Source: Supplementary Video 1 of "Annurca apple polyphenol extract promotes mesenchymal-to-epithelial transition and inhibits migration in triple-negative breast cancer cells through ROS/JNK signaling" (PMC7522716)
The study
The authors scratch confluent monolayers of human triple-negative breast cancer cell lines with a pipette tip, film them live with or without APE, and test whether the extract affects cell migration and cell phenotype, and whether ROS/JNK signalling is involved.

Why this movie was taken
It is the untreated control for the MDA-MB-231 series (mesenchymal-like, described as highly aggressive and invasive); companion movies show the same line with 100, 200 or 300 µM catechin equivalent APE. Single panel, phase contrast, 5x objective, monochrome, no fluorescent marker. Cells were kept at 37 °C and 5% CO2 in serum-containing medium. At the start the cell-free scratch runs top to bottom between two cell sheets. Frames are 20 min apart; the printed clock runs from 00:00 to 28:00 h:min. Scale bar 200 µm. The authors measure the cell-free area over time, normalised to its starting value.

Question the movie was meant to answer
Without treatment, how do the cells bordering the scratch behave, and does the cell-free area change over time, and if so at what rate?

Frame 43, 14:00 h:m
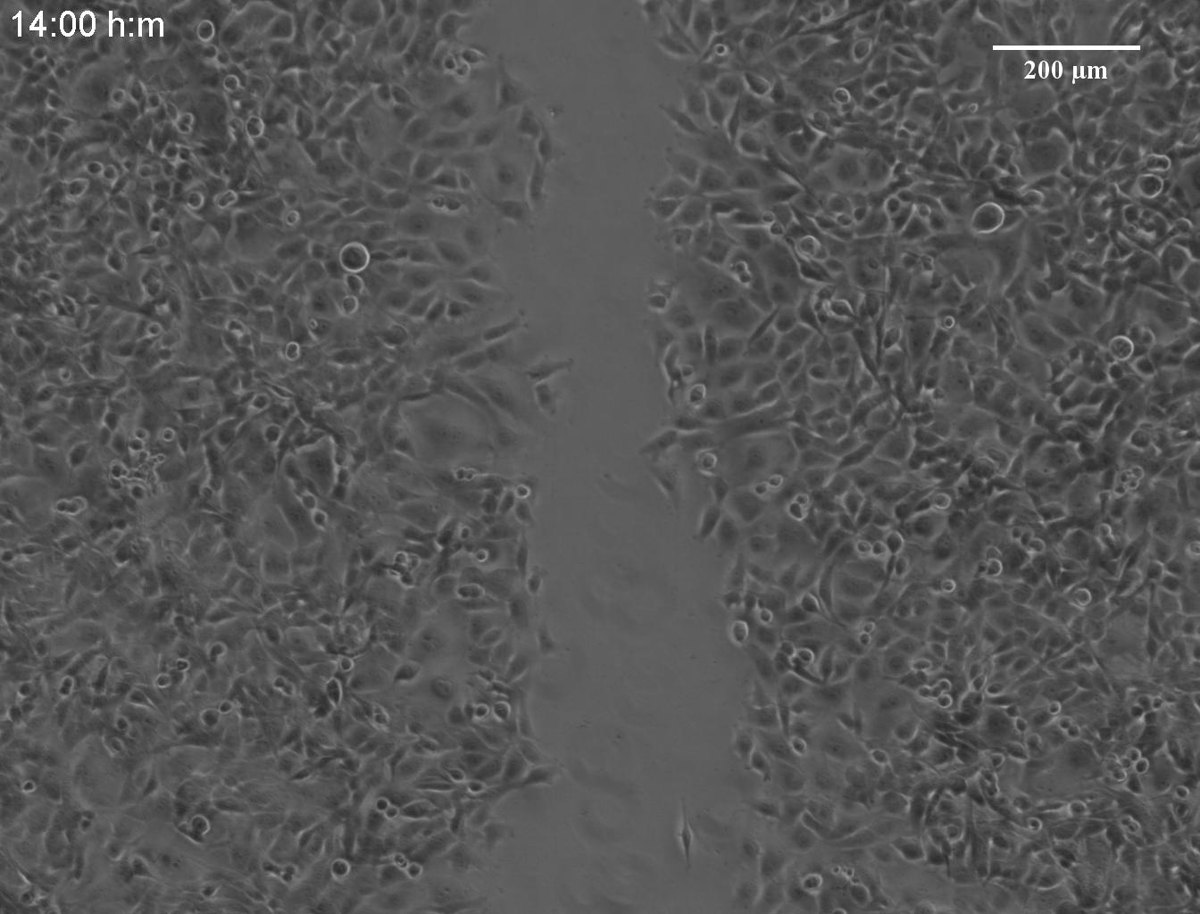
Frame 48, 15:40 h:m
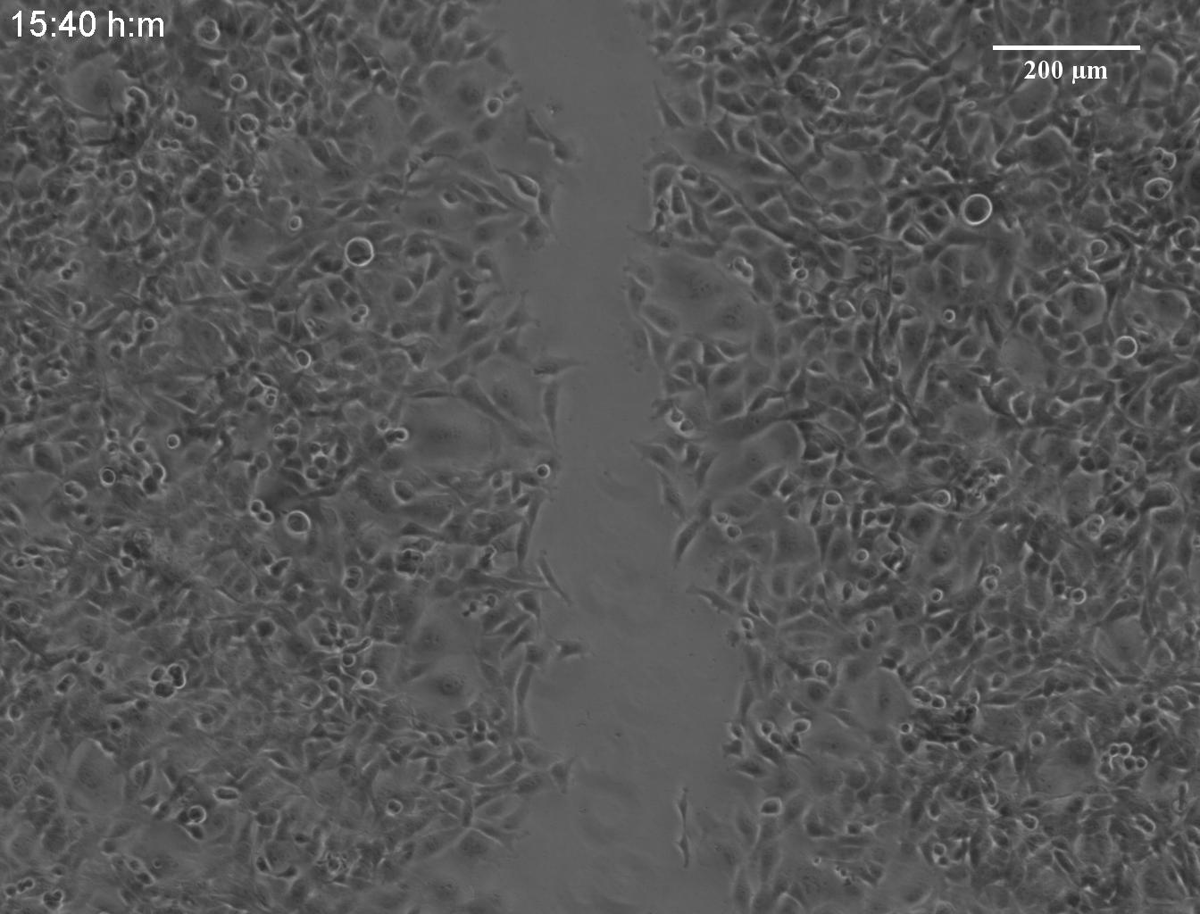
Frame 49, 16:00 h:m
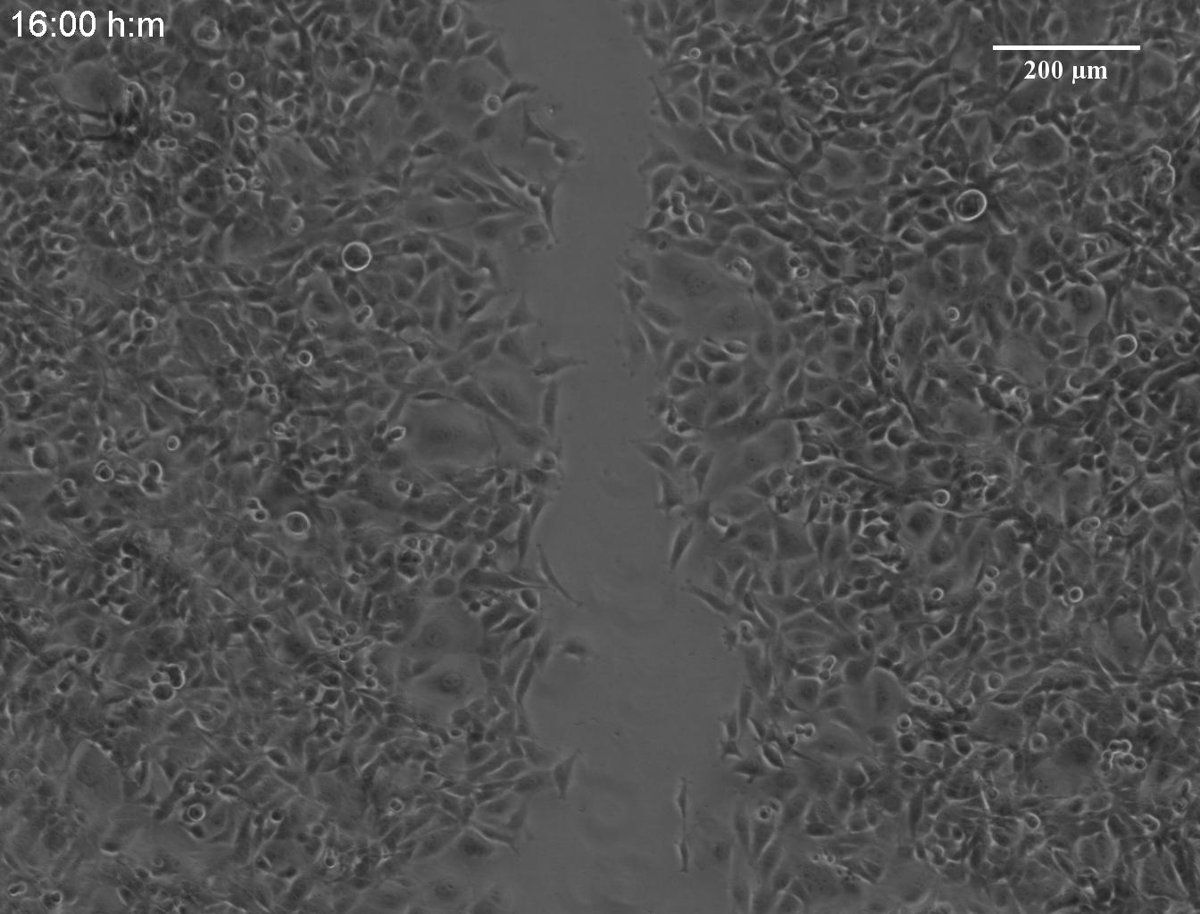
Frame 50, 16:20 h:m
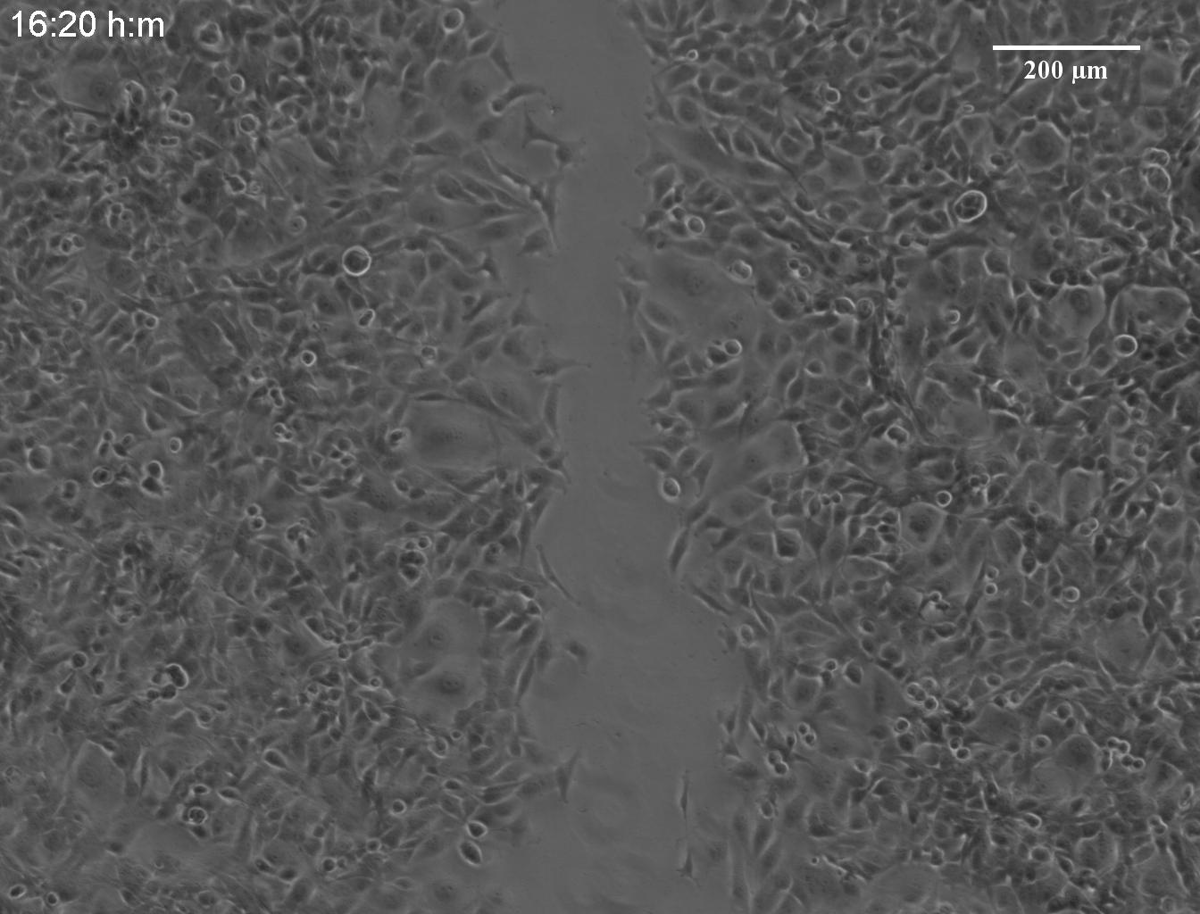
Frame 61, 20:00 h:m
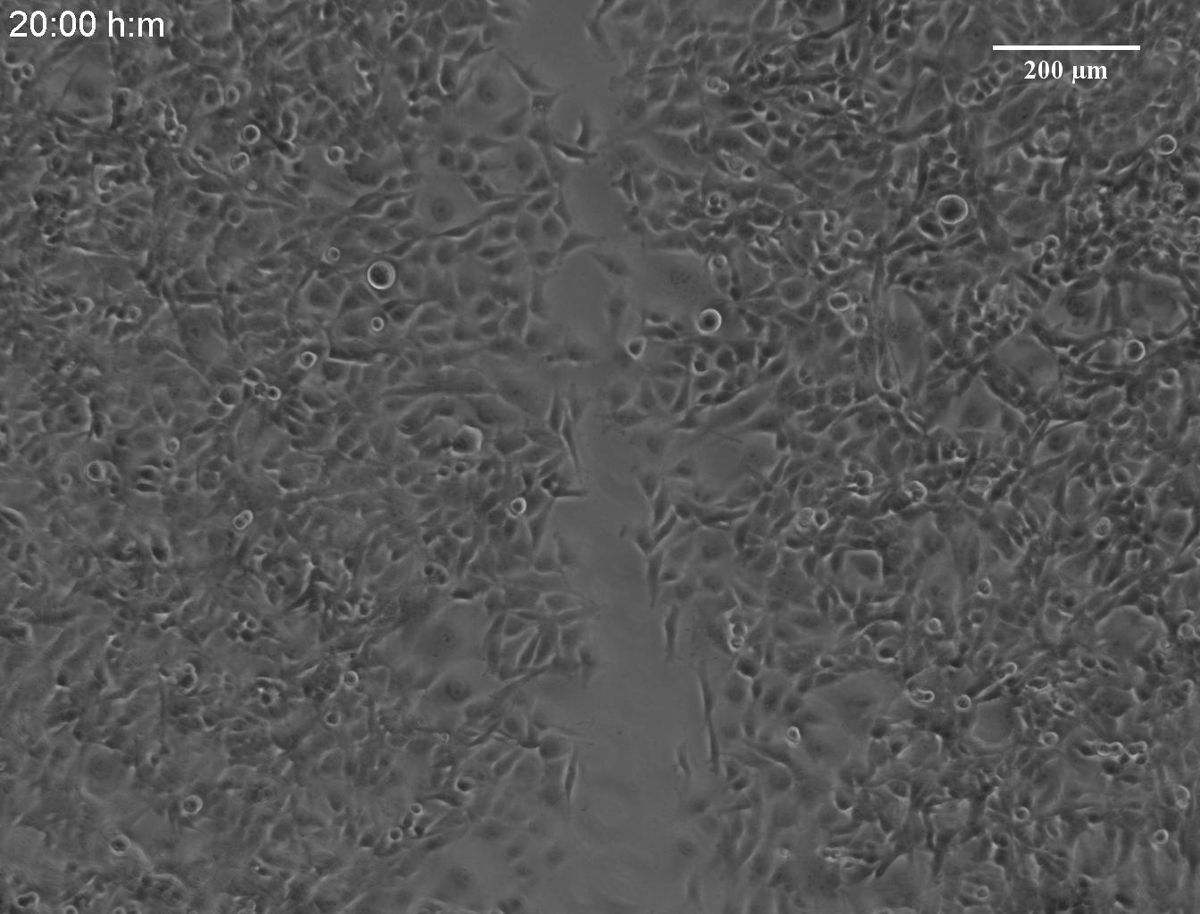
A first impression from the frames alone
Undivided round giants act as natural tracers: the two sheet interiors converge late, then stop when the fronts meet. Read approximately from the contact sheets, the distance between the two giants falls by about 85 µm (about 860 to 775 µm) between 14:00 and 20:00, then stays nearly constant to 28:00. A distance between two cells is immune to stage drift. The left giant had hardly moved from 08:00 to about 16:00, and the right one, as a flat cell, from 00:00 to about 12:40, although both fronts were already advancing. Inference: movement or pull reaches the deep sheet many hours after the border starts and ends at contact. That implies more mechanical coupling than the notes' picture of weakly joined individual crawlers. The alternative is that loosely attached round cells drift or are pushed by local crowding.

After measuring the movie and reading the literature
Rounded giant cells mislead about sheet movement
Two big rounded cells in a closing breast cancer cell scratch really move about 85 µm closer between 14 and 20 hours, but the ordinary cells around them were already moving inward before that and kept going afterwards, so the pair does not show when the deep sheet starts or stops.

Limits first: this is one pair of cells in one movie. The supposed second control, S9, is pixel-identical to S1, so there is no independent repeat, and no adhesion or division block exists in these data.

The movement is real. Two large cells, one deep in each sheet, round up and do not divide. Their separation falls from 866 to 782 µm between 14:00 and 20:00 and then stays at 773-785 µm. Drift of the stage cannot cause this.

The surrounding sheet does not share that timing. Flat neighbours converged by 35 µm in 8-14 h, by 23 µm in 14-20 h while the giants converged by 87, and by 19 µm in 20-26 h while the giants did not. Image velocimetry in fixed windows gives 4.0 µm/h both before and during 14-20 h, and 2.65 after. The tracker recovers an injected shift. The reader's own refutation, the same deep flow before 14 h, is met.

How general is the slip? I compared six rounded cells with their neighbours, four in S1 and two in S2. Three of six left the neighbours' 5-95% range in at least one window, five of twelve windows in all. The right giant is among them. The left giant is not: it lagged and then led, always within the range, and matched its neighbours at 20-26 h. One flat cell on the left moved about as fast as it. So rounded cells can mislead, but not all do, and weak attachment is only inferred.

Some results lean the other way. With 100 µM APE, flow 200-450 µm deep does rise after 14 h and fall after 20 h. The rise is gradual. The fall is a single-frame step at frame 61 that also appears in S1 and in S4, whose wound was still about 600 µm open, with changes in image brightness and in undirected motion. Something shared at printed 20:00, either the recording or the culture, therefore confounds any claim that movement stops because fronts meet. S5 shows no clear step.

What survives is ordinary: in S1 inward flow at 200-300 µm rises from 0.5 to 2.2 µm/h over the first twelve hours. Graded and backward-spreading flow is known in mammary tumour and MDCK sheets, and density or division could produce it without strong coupling. The source paper reports wound area, closure velocity and a motility-plus-division model.

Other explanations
1. Deep movement begins near 14 h and ends at contact (first reader): about 4%. Against: its own refutation (same deep flow before 14 h) is met in S1; flow persists to 28 h. For: in S2 deep flow does rise after 14 h and fall after 20 h, but that rise is gradual, S2's gap was not closed at 20 h, and the fall is a one-frame step.
2. The plateau at 20 h partly reflects an acquisition or culture disturbance: plausible (about 60%). For: same-frame drop in S1, S2, S4, including a wound still about 600 µm open, with intensity steps. It could be a shorter true interval or a real slowing; not separable. Against: S5 shows no clear step; the giants' separation was already levelling from about 19:00.
3. Weaker delayed spread: in S1 at 200-300 µm depth 0.53 [0.01,1.04] µm/h at 0-6 h, 2.23 [1.93,2.58] at 6-12 h. Seen; coupling versus density, division or crawling into vacated space untested.
4. Drift or tracking error as the cause: about 2%; separations and left-plus-right inward sums cancel drift, injected shift recovered.

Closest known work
PMC3435317 (opened, passages; nearest): DA3 mammary tumour wound assay. Untreated front cells faster than deeper cells at roughly constant velocity, all decelerating after closure; with HGF/SF distant cells accelerate layer by layer. Same: graded flow, later slowing. Differs: line; here an early rise at 200-300 µm in serum medium without added HGF/SF; my late slowing is confounded at frame 61.
PMC4109844 (opened, passages): backward-propagating coordination waves in DA3 and MDCK wounds. Same delayed inward spread; other lines and measures.
PMC5990758 (opened, passages): MDCK velocity depends on density, with backward waves.
PMC7235313 (search text only): model of a motility wave from edge into bulk.
PMC11354328, PMC9960874 (search text only): polyploid giant MDA-MB-231 cells after drugs.
What is left as new: only the caution, from 3 of 6 cells, that rounded cells can depart from local sheet flow.

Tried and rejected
Onset at 14 h: rejected in S1 by PIV and flat-cell tracks; S2 is less clean. Stop at contact: not supported, and 20:00 coincides with a shared discontinuity. S9 as a repeat: a copy of S1. Right flat giant tracked frames 8-37: rejected, forward-backward error 34 px, so its early stillness rests on views only. Landmark 'L flat A' moved inward 24.5 µm from 16 to 20 h, more than the left neighbour median, so the left sheet is uneven and one flat cell there kept pace with the giant. 'L flat B' moved 1.4 µm. First neighbour run gave no output. PIV speeds near the front fall below the front's own advance, so absolute values are probably low. Gap widths after 20 h are unreliable. Cannot be run here: adhesion knockdown, mitomycin, an independent untreated movie.

